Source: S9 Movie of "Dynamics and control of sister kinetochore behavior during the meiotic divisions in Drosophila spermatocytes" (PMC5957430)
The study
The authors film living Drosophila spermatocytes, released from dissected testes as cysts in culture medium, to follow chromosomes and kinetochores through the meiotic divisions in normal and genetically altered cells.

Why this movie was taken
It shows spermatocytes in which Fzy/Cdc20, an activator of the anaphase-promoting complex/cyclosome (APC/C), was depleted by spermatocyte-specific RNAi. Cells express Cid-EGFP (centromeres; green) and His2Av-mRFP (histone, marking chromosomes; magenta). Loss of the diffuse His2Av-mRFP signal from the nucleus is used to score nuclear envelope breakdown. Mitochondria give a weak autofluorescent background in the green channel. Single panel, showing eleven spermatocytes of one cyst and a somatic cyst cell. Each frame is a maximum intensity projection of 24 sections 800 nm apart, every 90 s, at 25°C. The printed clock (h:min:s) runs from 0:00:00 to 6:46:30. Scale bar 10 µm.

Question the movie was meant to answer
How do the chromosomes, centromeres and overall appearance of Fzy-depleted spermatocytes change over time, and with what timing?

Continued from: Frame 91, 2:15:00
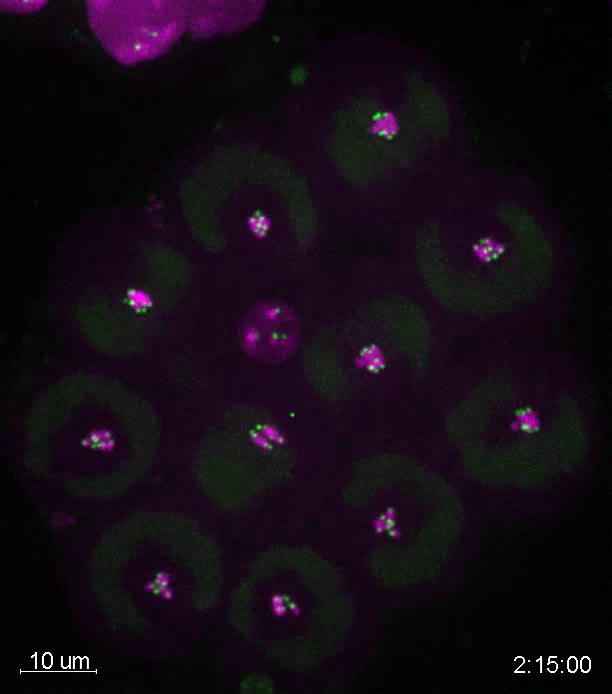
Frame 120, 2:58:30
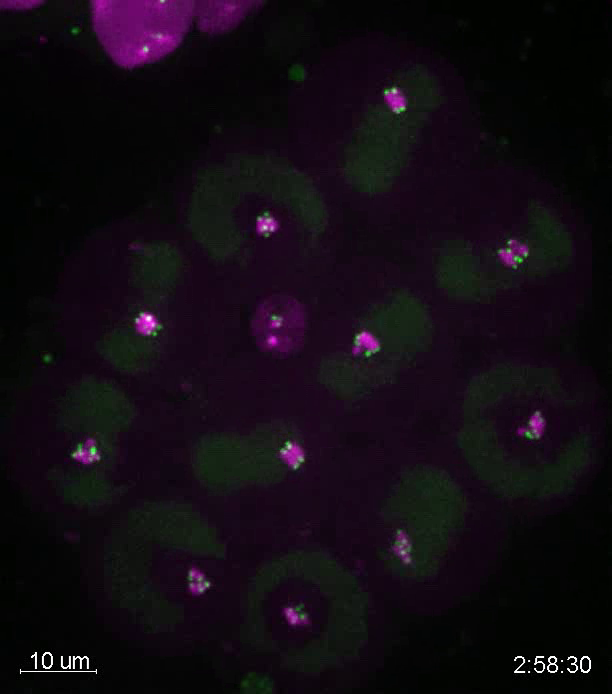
The spermatocytes remain arrested in metaphase I, now about 2 h 15 min to 2 h 30 min after envelope breakdown. All eleven keep a single chromosome set with Cid-EGFP mainly at its margins; none divides or rebuilds a nucleus. This strengthens the case for an APC/C block over a short delay, with securin and cyclin B probably still stable. The presumed somatic nucleus keeps its diffuse histone.

The spindles have not frozen, however. The left-flank set shows centromeres in opposed rows at 2:43:30–2:51:00, then clumps by 2:58:30 as its mitochondrial ring becomes two flanking masses. The upper-right mitochondria make a similar change earlier, so both spindles probably turned. In the topmost, central-lower and lower-right cells, mitochondria gather into broad masses with chromosomes near one end or edge, hinting that spindle and mitochondria are losing their mutual centring.

Each cell still resolves about five to eight Cid-EGFP dots, far from the sixteen expected if all sister centromeres had parted, although overlap can hide some. Homologs and sisters therefore both appear to stay joined.

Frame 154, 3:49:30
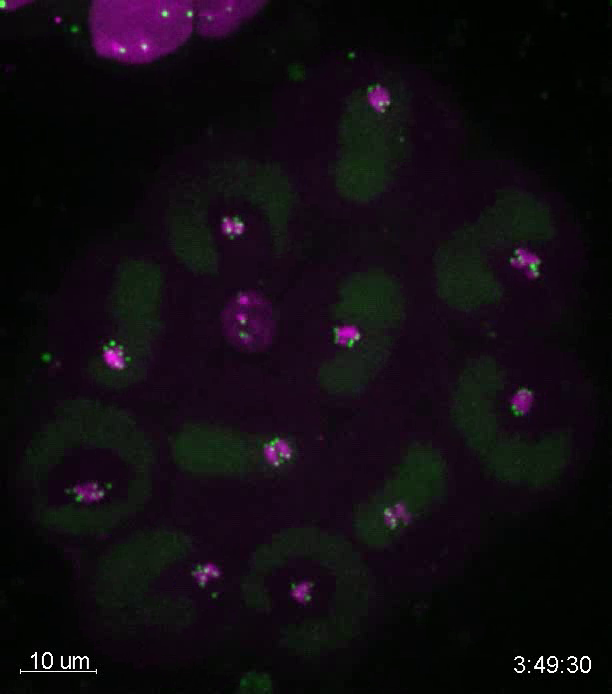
The spermatocytes remain arrested about 3 h to 3 h 20 min after envelope breakdown: each of the eleven keeps one condensed chromosome set, with no large bivalent segregating and no nuclear re-formation. Prolonged Cdk1 activity and intact homolog links remain the likely cause. In fly males these links are conjunction proteins, and separase must cleave one of them, UNO, to release the bivalents (PMC7529252).

What changes is that single Cid-EGFP dots leave the chromatin in several cells. The lower-left cell shows this from about 3:16, at times with dots on opposite sides of its set. The topmost cell draws one dot out from about 1 µm at 3:19:30 to 5 µm at 3:46:30, with a faint second dot opposite. Dots in the left and left-flank cells stand 1–2 µm clear. The bottommost cell's dots move out about 2 µm at 3:18–3:21 but return by 3:27, so displacement can be reversible. The dots carry no visible histone, as expected of fourth chromosomes, which His2Av-mRFP does not readily show (PMC6538143); opposite departures fit their homologs being pulled toward opposite poles.

The left-flank mitochondria form a ring again while the right-hand ring opens. The upper-right masses join on one side, leaving the chromosomes at their edge, which supports continuing spindle turning and loss of centring.

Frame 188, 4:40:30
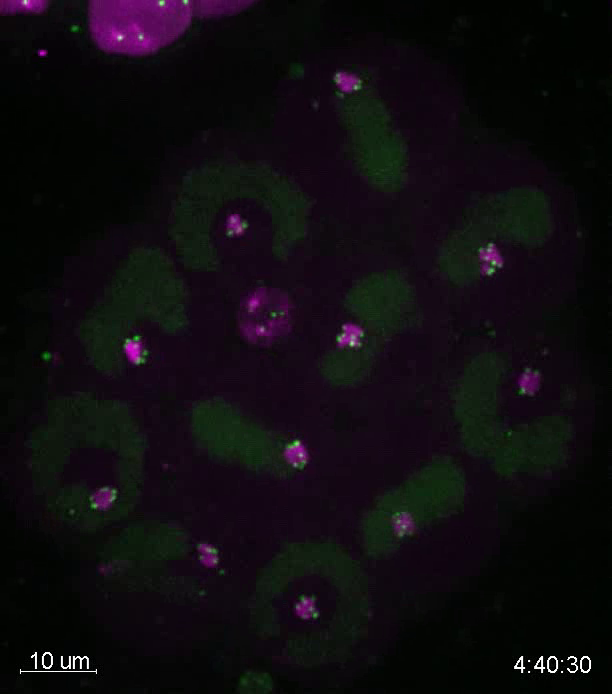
The spermatocytes are still arrested in metaphase I, about four hours after envelope breakdown: all eleven keep one condensed chromosome set, and none segregates its large bivalents or rebuilds a nucleus. A block this long and uniform makes a simple delay very unlikely and fits persistent cyclin B and securin without APC/C-Fzy.

Stray Cid-EGFP dots now appear as opposed pairs. In the left-flank cell, two dots leave the set in opposite directions, each about 3 µm from its centre at 3:54:00 and about 14 µm from each other at 4:06:00, before swinging out of line. The topmost cell also shows dots several micrometres out on both sides at times; the lower-left cell keeps one or two a few micrometres away, and the right-hand cell releases one by 4:21:00. Opposed pairs fit fourth-chromosome homologs drawn to opposite poles better than random Cid-EGFP aggregates. Counts including the strays rarely exceed eight per cell, so sisters need not have split.

The left-flank set drifts from the middle of its mitochondrial ring to the rim, while the topmost set stays at the tip of its mitochondrial mass as both swing round. Cytoplasmic organisation thus keeps shifting although the cell cycle is stalled.

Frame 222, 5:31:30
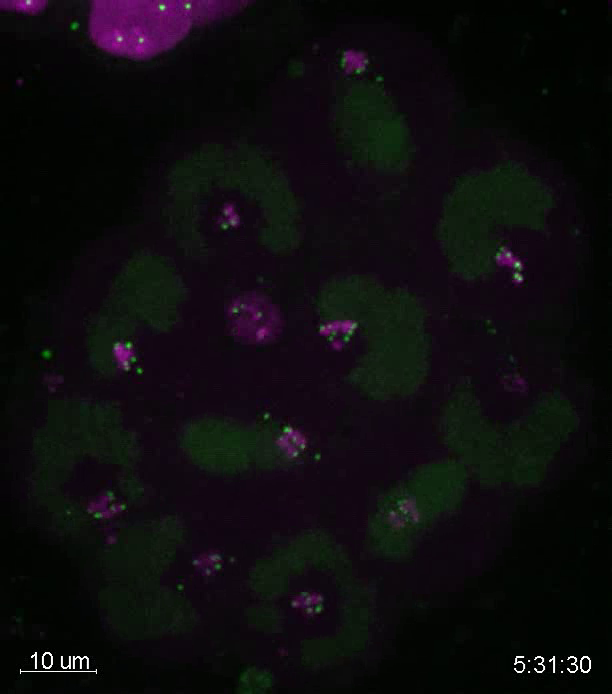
The arrest continues almost five hours after envelope breakdown, but the bivalents are no longer holding together as neatly. No cell divides or rebuilds a nucleus.

In the central-lower cell, one Cid-EGFP dot emerges by 4:49:30. From 4:57:00 two dots flank the chromosome set on opposite sides, and they then stay roughly 8–10 µm apart. Similar opposed pairs recur around the right-hand, lower-left and topmost sets, and a dot stands clear of the left set. This lasting displacement strengthens the case for fourth-chromosome homologs pulled to opposite poles. Whether they have fully disjoined is unclear, because thin chromatin between them could be too faint to see.

The upper-right set stretches from 5:06:00, while the central and left-flank sets broaden by 5:31:30. Hours of spindle pull are probably wearing down the conjunction-protein links, first in the smallest bivalent. From about 5:00 the compact histone signal of the lower-right, lower-left, bottommost and left-flank sets falls by a third to a half, while that of the somatic nucleus falls much less, so their chromatin may be loosening, unless these sets are sinking in depth. The right-hand chromatin dims abruptly in the last frame, too fast for decondensation, so it has probably moved out of depth.

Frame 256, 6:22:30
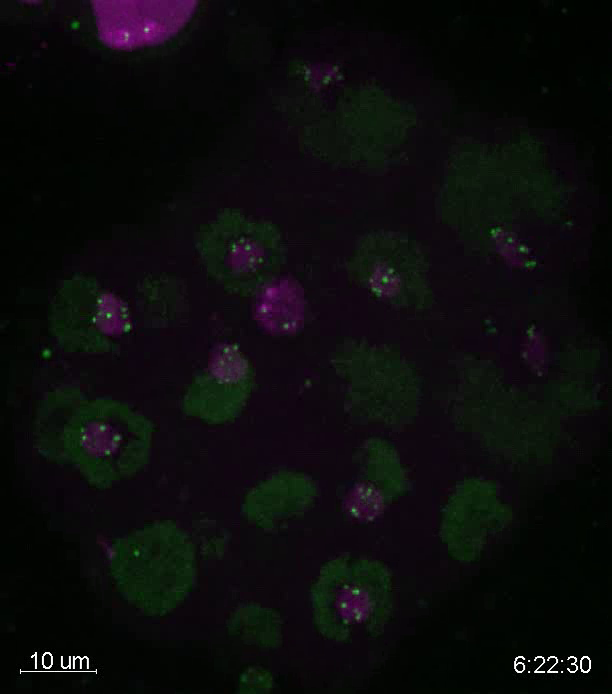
The spermatocytes are starting to leave the arrest without separating their homologs. Between 5:31:30 and 5:52 the left-side, bottommost and central-lower sets lose 40–60% of their peak histone signal while the somatic nucleus keeps its own, so the chromosomes are probably decondensing. Several sets then stretch to about 5–6 µm with centromeres toward both ends: left, bottommost and central-lower by about 5:57, central until 6:10, upper-right still at 6:22. This resembles an anaphase pull on homologs that cannot part, as after separase loss (PMC4847790). The earlier cells gather again and round into smooth bodies 4–5 µm wide with diffuse His2Av-mRFP, probably single unsegregated nuclei, although re-formation of the envelope is not proven.

Mitochondria divide meanwhile. The central-lower mass pinches in two between 5:57 and 6:01:30, and the cyst goes from about eleven masses to about sixteen by 6:21, several without chromatin. The cytoplasm is probably being partitioned, perhaps by cytokinesis, though no furrow is resolved. Lower cells change first and the topmost, right-hand and upper-right last, broadly echoing entry. This resembles slippage as Cdk1 activity falls, perhaps through residual APC/C activity, but deterioration remains possible.

The central-lower set moves off, leaving its stray centromere 11–15 µm behind. The lower-left set fades from view by 6:01:30, its fate unknown; the right-hand chromatin returns, so its fading was out-of-depth movement.

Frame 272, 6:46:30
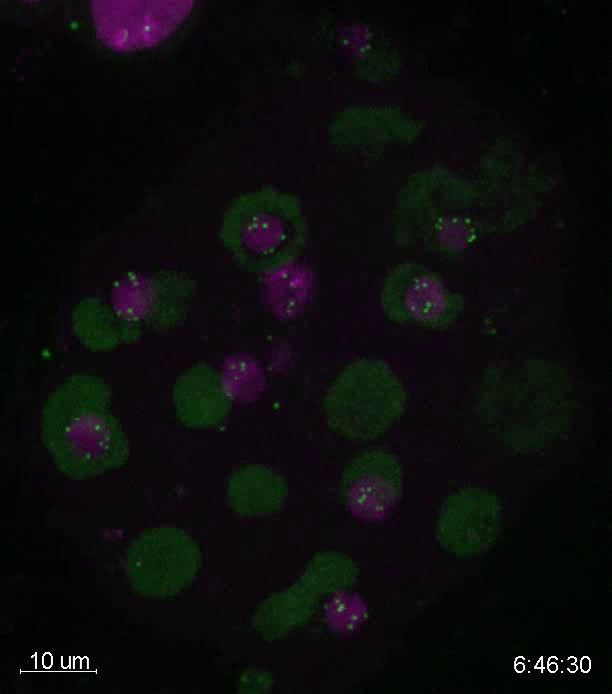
The spermatocytes are completing their exit from arrest without segregating homologs. Round chromatin bodies widen to about 5 µm in the central, central-lower, lower-right, bottommost and left-side cells, and their total His2Av-mRFP signal keeps rising while the somatic nucleus changes little, as expected if re-formed envelopes are importing histone. The late upper-right set shortens from a bar and rounds up by 6:46:30, with about seven Cid-EGFP dots around one body. Most nuclei therefore probably carry nearly the full unsegregated set, with sister centromeres still together.

The topmost mitochondria gather into two masses, while masses without visible chromatin round up elsewhere, consistent with cytoplasmic division but with no resolved furrow. Loss of separase can likewise give nucleate and anucleate daughter cells (PMC4847790). The bottommost dumbbell forms as an opening ring meets a separate mass, so its two lobes are not a fresh division.

From 6:25:30 two Cid-EGFP dots, probably the separated fourth chromosomes, lie about 4–7 µm from the central-lower nucleus and stay outside it. The right-hand chromatin leaves view by 6:34:30, its fate unclear.

Entry thus looked normal, but arrest lasted more than five hours. Late slippage remains likely, perhaps through gradual cyclin B loss, although deterioration is possible.

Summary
These spermatocytes enter meiosis I but, depleted of Fzy, stall with their large homologs still joined. From 0:00:00 to 0:28:30 intact nuclei hold diffuse His2Av-mRFP while centromeres shift locally. Envelope breakdown starts near 0:30:00 and reaches all eleven cells by about 0:45:00, as territories condense into bivalents. The spindles, inferred from mitochondrial bands and chromosome movement, gather, lose and regather bivalents until roughly 1:24:00, consistent with correction of kinetochore attachments. Each cell then keeps one condensed set, with centromeres mostly at its margins. APC/C-Fzy normally triggers destruction of securin and cyclin B, so both probably persist here, keeping separase inactive and Cdk1 active. Spindles apparently turn and lose their centring within the mitochondria. From about 3:16 single centromeres leave the sets, later often as pairs on opposite sides. Lower and left sets decondense from about 5:15–5:45, several sets stretch to 5–6 µm between about 5:50 and 6:22, and mitochondria divide. By 6:46:30 nine rounded chromatin bodies remain visible, probably unsegregated nuclei. This suggests slippage, although deterioration is not excluded.

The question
The movie answers the central point clearly: entry and bivalent gathering proceed, but timely anaphase I fails. The 0:25:30 and 0:45:00 frames bracket the staggered envelope breakdown. In the authors' control cyst, anaphase I follows breakdown by 26–29 minutes; here, at 2:58:30, all eleven cells hold a single compact set more than two hours after breakdown, and the arrest lasts roughly five and a half hours in the first cells to leave it. The 6:46:30 frame shows rounded chromatin with dispersed centromeres and compacted mitochondria, without two orderly chromosome groups. Resolved centromere dots rarely exceed eight per cell, so sisters do not visibly separate. The answer is partial for the late phase, because envelopes, spindles, cyclin B and plasma membranes are unlabelled and two cells' chromatin is lost from view. One RNAi cyst cannot by itself prove that Fzy loss is the cause.

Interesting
1. Mitochondrial masses rise from about eleven to sixteen between 5:37 and 6:21, and several chromatin-free ones lie among those with one nucleus at 6:46:30, resembling the nebenkern of early spermatids. Separase-depleted spermatocytes can also give nucleate and anucleate daughters (PMC4847790). The cells may partition cytoplasm and begin differentiating without segregating chromosomes. I am fairly sure that the mitochondria divide, less so of cytokinesis. Membrane, lamin and spermatid markers, with a cyclin B reporter, would test this against deterioration.

2. Single Cid-EGFP dots leave the sets, and in eight of the eleven cells two at times stand on opposite sides, up to about 14 µm apart in the left-flank cell at 4:06:00. Prolonged pulling may separate fourth-chromosome homologs without normal anaphase while the large bivalents hold. I am confident that the displacement is real, moderately so of the dots' identity. A fourth-chromosome label, a spindle poison, and altered conjunction proteins would test it.

3. Envelope breakdown spreads from the lower cells upward and to the right in about 16 minutes, and the order in which chromatin later loosens echoes it (rank correlation about 0.7 across eleven cells), although depth differences could contribute. Entry signals may pass through ring canals, and exit may be timed from entry. The entry order is clear; the mechanism is speculative. A Cdk1 sensor and ring-canal ablation across many cysts would test it.

